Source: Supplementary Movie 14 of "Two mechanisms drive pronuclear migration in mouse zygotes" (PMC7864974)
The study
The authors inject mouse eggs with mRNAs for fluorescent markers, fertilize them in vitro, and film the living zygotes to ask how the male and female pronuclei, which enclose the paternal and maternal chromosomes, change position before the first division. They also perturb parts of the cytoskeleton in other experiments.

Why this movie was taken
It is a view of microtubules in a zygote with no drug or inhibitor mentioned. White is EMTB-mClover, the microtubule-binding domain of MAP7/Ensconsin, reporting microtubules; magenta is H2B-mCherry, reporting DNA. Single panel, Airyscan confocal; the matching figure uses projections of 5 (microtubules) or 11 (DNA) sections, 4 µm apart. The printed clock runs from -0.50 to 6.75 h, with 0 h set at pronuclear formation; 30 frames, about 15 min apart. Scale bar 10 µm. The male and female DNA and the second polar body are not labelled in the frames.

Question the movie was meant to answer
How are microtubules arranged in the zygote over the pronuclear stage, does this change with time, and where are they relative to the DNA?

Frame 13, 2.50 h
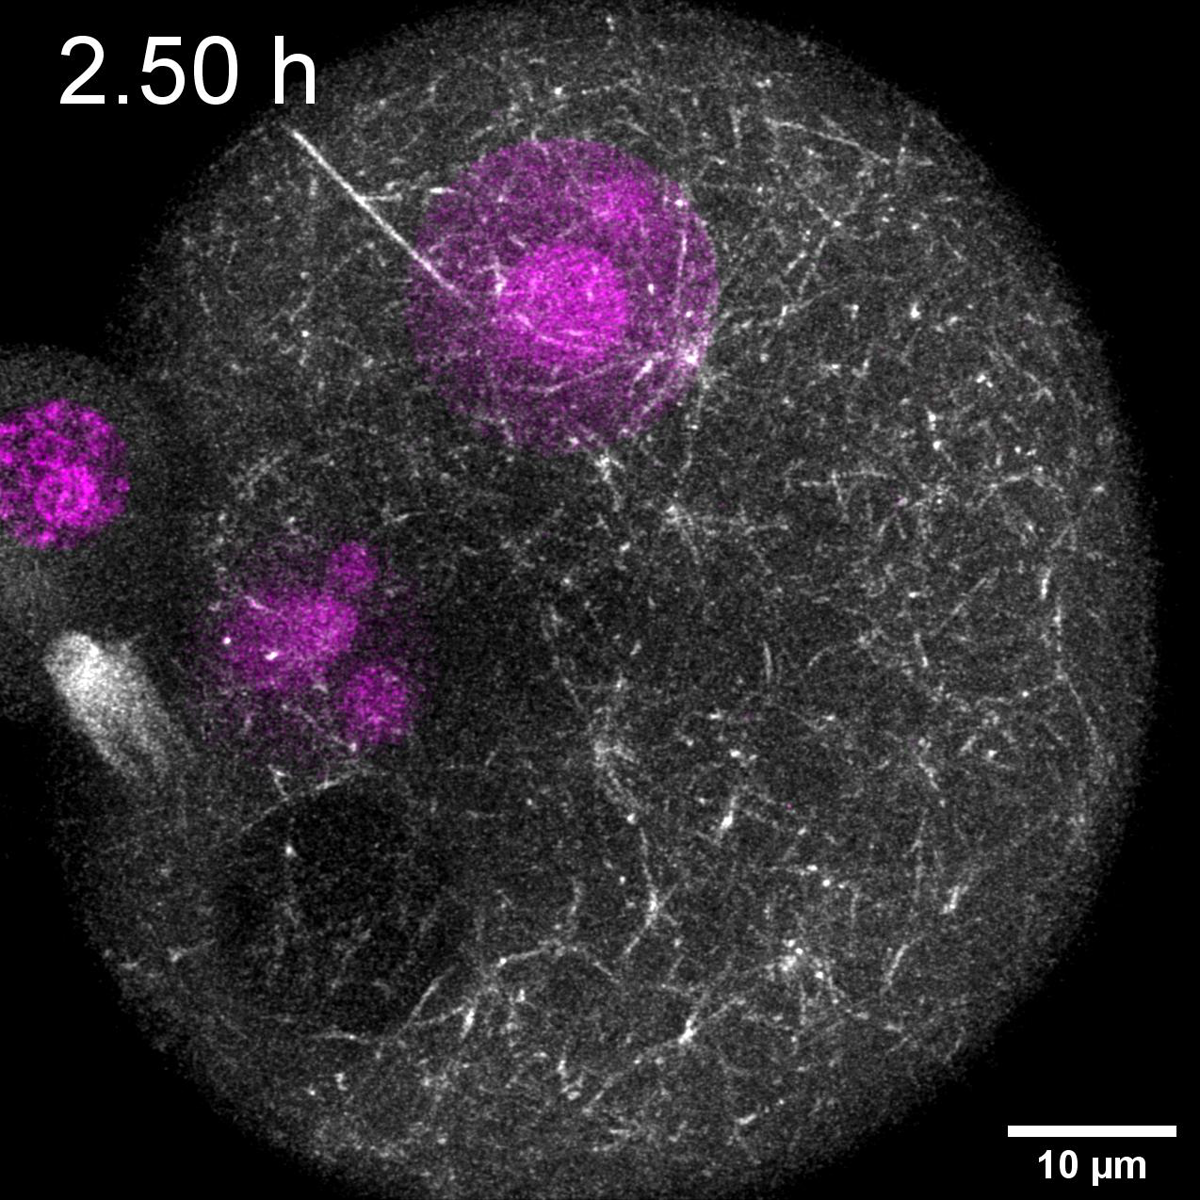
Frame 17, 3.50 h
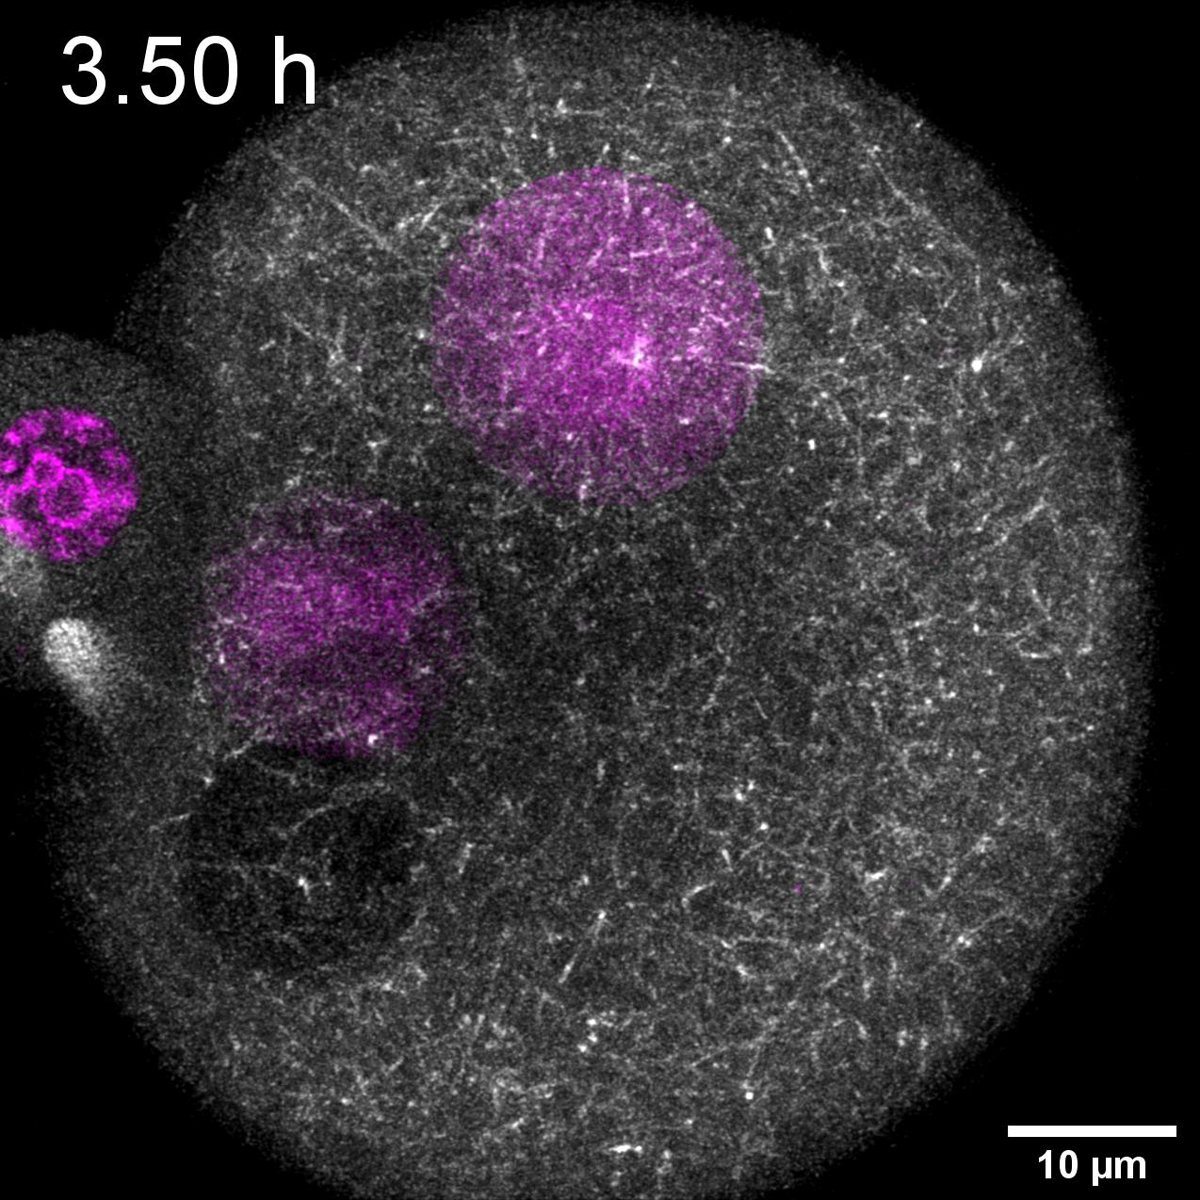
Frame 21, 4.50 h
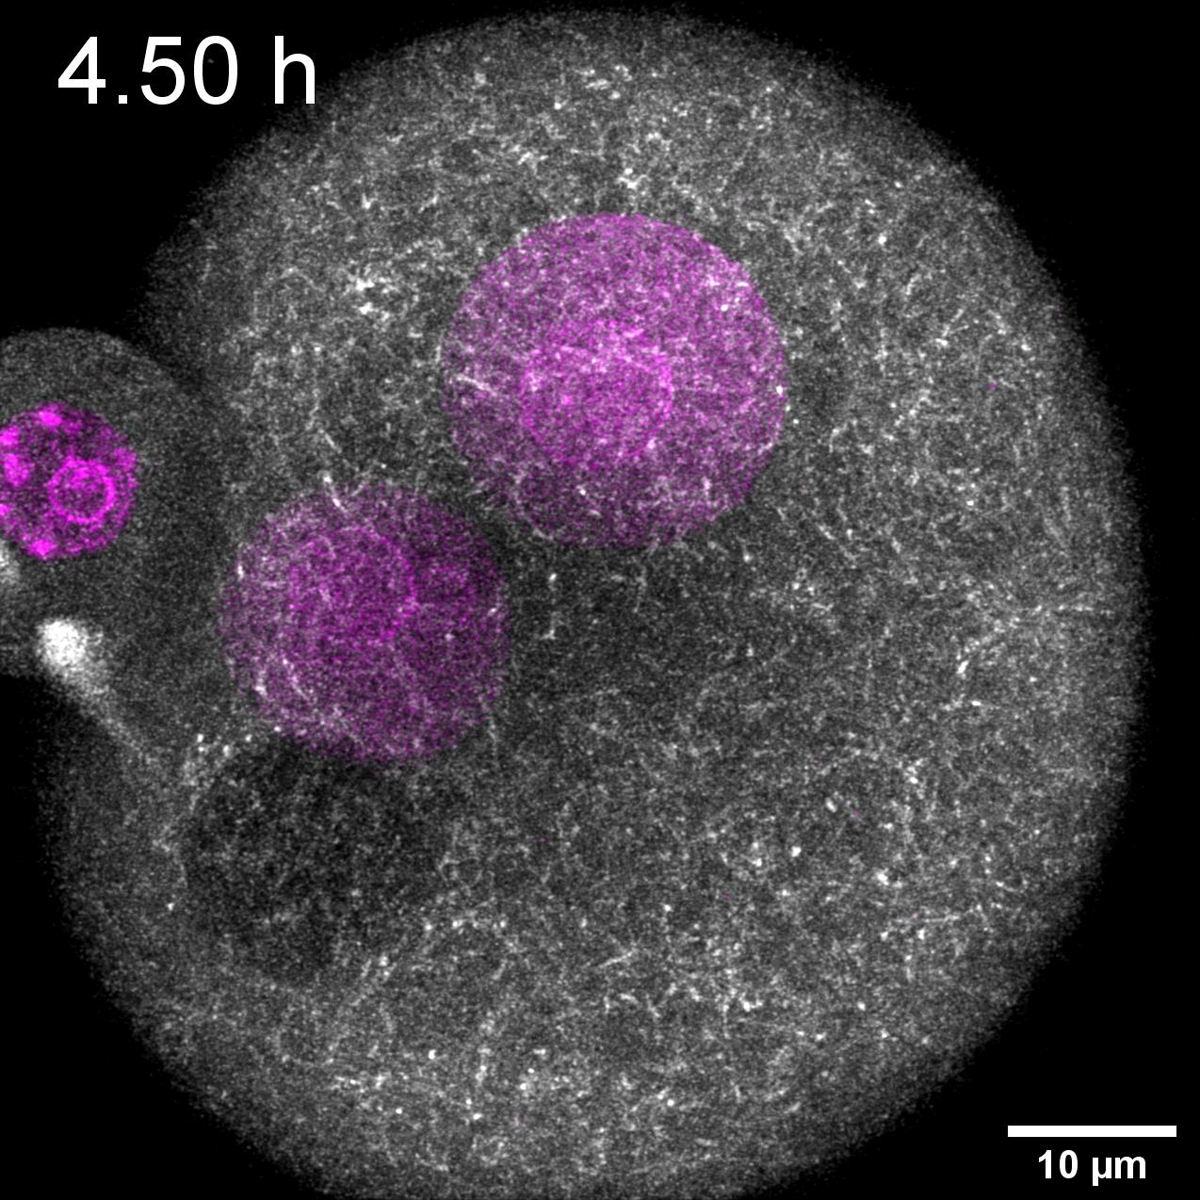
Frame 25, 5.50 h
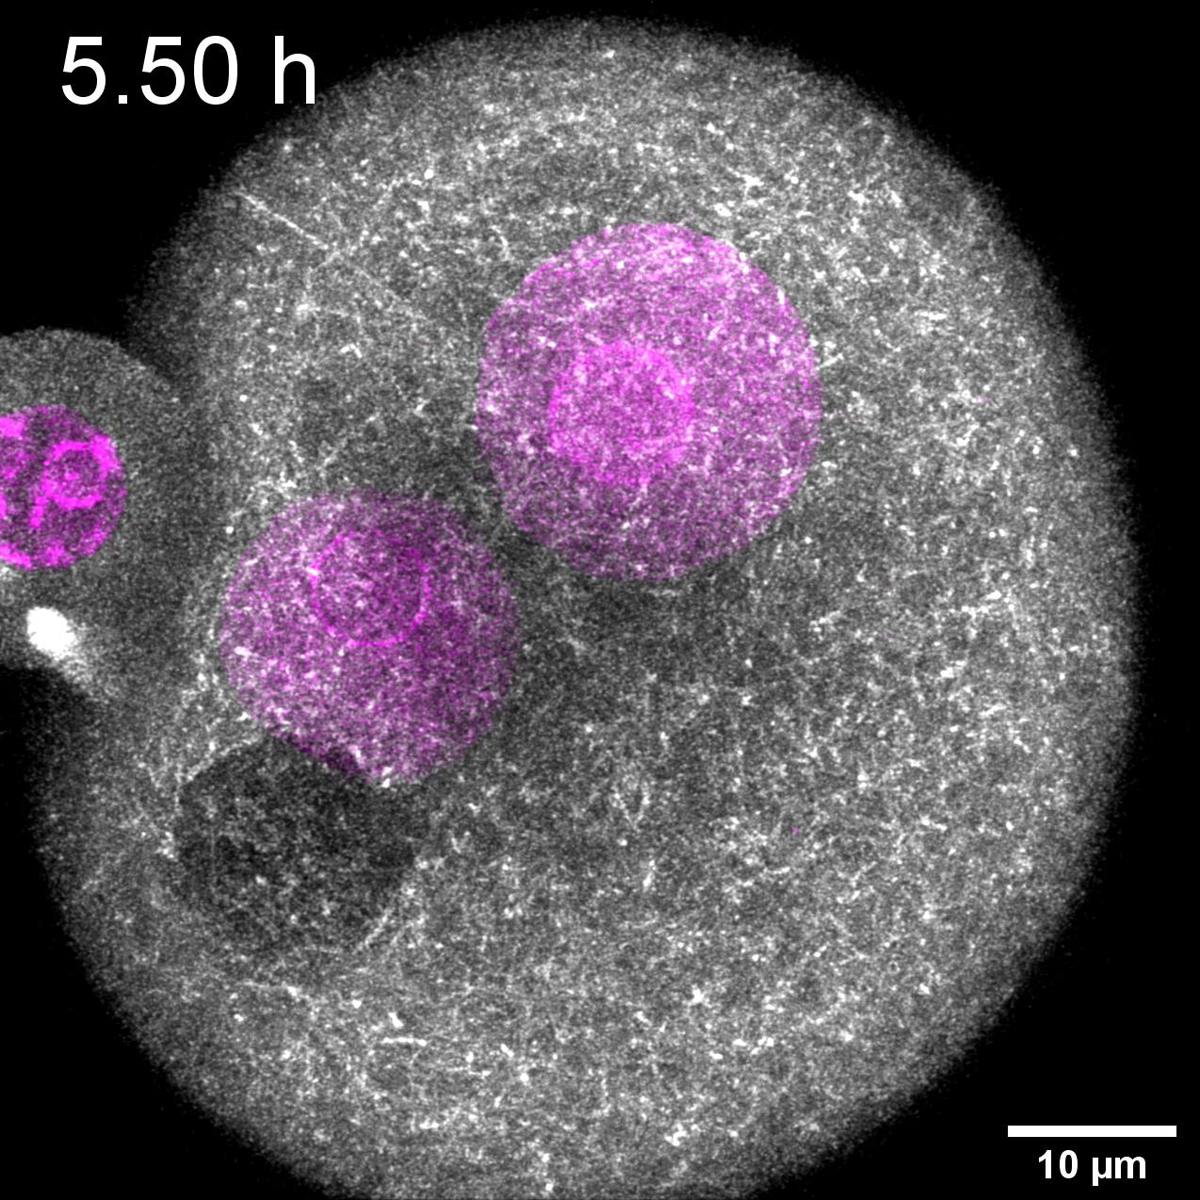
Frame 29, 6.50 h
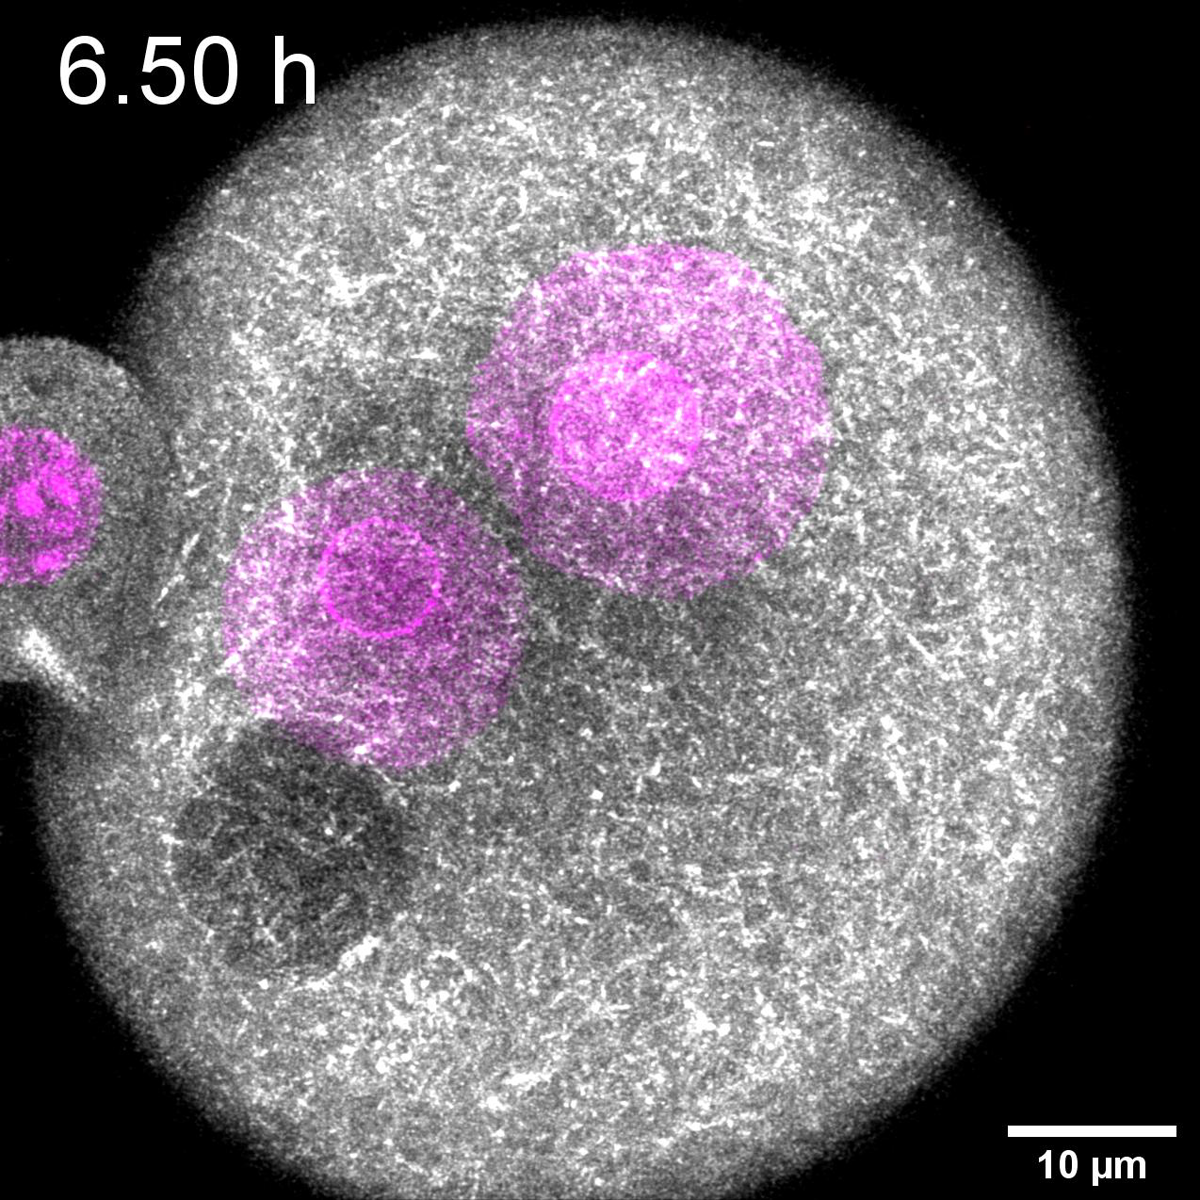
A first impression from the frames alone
The polar-body nucleus shows sharp H2B rings well before the pronuclei do. Seen: the polar-body nucleus shows a crisp H2B ring with bright chromocentre-like spots by about 2.75 h (frame 14). At that time both pronuclei hold H2B-filled bodies, and their rims emerge only near 4.25 h (frame 20). Established: second polar body and female pronucleus receive sister maternal chromatid sets from one meiosis. Inference: perinucleolar chromatin organization may depend on nuclear volume, import or histone supply rather than on a shared clock. The small polar body may have too little free H2B to fill its nucleolus precursor body, which would unmask the ring early. Better optical access to the polar body could contribute. The earlier notes did not describe this difference.

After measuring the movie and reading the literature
Polar-body nucleus shows H2B rings before pronuclei
In one filmed mouse zygote the small polar-body nucleus shows histone rings around its nucleolus-like bodies about an hour and a half before the two pronuclei do, most likely because in the pronuclei the bodies are first filled with labelled histone that hides the ring, though the cause was not tested.

First, what was not done: no DNA dye, nucleolus-body marker, depth-matched single sections or H2B dose series exists in these movies, so every cause below is untested. Ring timing rests on one zygote; none of the five other movies opened can test it.

The second polar body and the female pronucleus carry sister chromatid sets from one meiosis, so a difference between them is worth explaining. The observation holds in this zygote. With the microtubule signal removed, the polar-body nucleus shows small rings at 1.75-2 h and a crisp ring from 2.75 h, its rim about twice its inside. Over that time both pronuclei hold solid H2B-filled bodies without a rim peak. Rims become clear near 4.25 h; the male rim stays weak. Saturation does not explain this.

The data do not show that polar-body chromatin is organised sooner. In both pronuclei the rim appears as the bodies empty, and relative to nucleoplasm it hardly changes (female 1.60 to 1.68, male 1.66 to 1.79) while the fill falls. Published FISH places pericentromeres around female bodies rapidly after fertilisation, less completely around male ones (PMC3517311). A ring hidden by labelled histone is the best single reading, about 55%.

Several results count against it. At equal absolute fill the rim is dimmer earlier in both pronuclei (female 56 vs 84, male 88 vs 109), so hiding cannot be everything. The inside of the polar-body ring is no darker than the female body in absolute units; its chromatin is brighter, which a smaller nucleus could explain. The brightness-range measure does not separate polar body from male in this movie. Projection and focus may add to the lag.

What repeats is narrower: in five of five judged zygotes of Movies 1, 2, 15 and 19 the pronuclei have filled bodies and no filled body is seen in the polar body. Three are fully measured (female range about 5-7, polar body about 2), one has a single time point, one is by eye. These movies are coarse, so a small, modestly filled body could be missed.

Why the polar body would not fill is inference. Body volume follows egg material per nucleus (PMC6101414), and nucleoplasmin binds H2A-H2B (PMC4997359, abstract). In two of two Cyto D zygotes the clustered nuclei fill, but their share of egg cytoplasm was not established.

The source paper does not discuss this, although Fig. 7a shows it unlabelled; Figs 1a and 8 and the captions add nothing, and the Supplementary Figures were unavailable. H2B in nucleoli and perinucleolar rings are known. Only the polar-body comparison is left as possibly new.

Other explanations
(1) Optical access or projection, about 20% as main cause. For: the figure uses a projection of 11 DNA sections 4 um apart, so the 9 um PB is about two sections while a pronucleus stacks several; the female has soft edges before frame 18; PB ring sharpness varies with focus (frames 12, 22-23, 27-30); the female rim drops at frames 19 and 23. Against: blur or overlap cannot make a body brighter than nucleoplasm out of a dark centre, and the sharp-edged male is filled too. (2) Truly earlier or denser perinucleolar chromatin in the PB, about 20%. For: the pronuclear rim is dimmer earlier at equal fill; the PB also has chromocentre-like spots the pronuclei lack; almost 30% of male NPBs lack satellites at PN3. Against: published early satellite association in the female pronucleus; rim relative to nucleoplasm is nearly constant. (3) Degenerating PB, under 5%: its area is stable at about 17-19 thousand px from frame 9 to 25; but one PB in Movie 15 does change shape late. (4) Saturation or microtubule bleed-through, under 3%.

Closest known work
Nearest: PMC6101414 (opened, passages): live H2B-mCherry and EGFP-NPM2 in mouse zygotes; small NPBs fuse to one; NPB number and volume depend on NPB material per pronucleus. Differs: the passages returned do not treat H2B fill or the polar-body nucleus; its figures and movies were not seen and may show fill. PMC3517311 (opened, passages): satellites organise rapidly around female NPBs, less completely around male ones; no polar-body passage returned. PMC8321678 (opened, passages): perinucleolar ring and H3 variants; polar body used only to identify the maternal pronucleus. PMC6165600 (opened, passages): overexpressed H2B-ECFP sequestered and more mobile in nucleoli of cancer cells; same kind of fill, other cells. PMC11065130 (opened, passages): review, NPM2 in nucleoli. PMC4997359 (abstract only): nucleoplasmin binds H2A-H2B. Left as new: only the comparison of the second polar body with pronuclei, not found in the searches made.

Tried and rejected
Automatic ring search over all radii locked onto noise and nuclear edges in the pronuclei. The large-radius fill search also caught the nuclear edge (FILL columns not used); replaced by a profile constrained inside the nucleus. p97/p25 separates PB from female in the coarse movies but fails in Movie 14 (PB vs male overlap; PB raised by rings and spots), so images and profiles carry that movie. Output for Movie 15 nocodazole after frame 4 and for Movie 19 DMSO was cut off and not rerun. The coarse movies could blur a small PB body: the nearest size-matched control is the female pronucleus of Movie 1 frame 7 (area 3132 px, range 3.79) against PB areas of 1275-2411 px, so modest fill in a small PB body cannot be excluded.

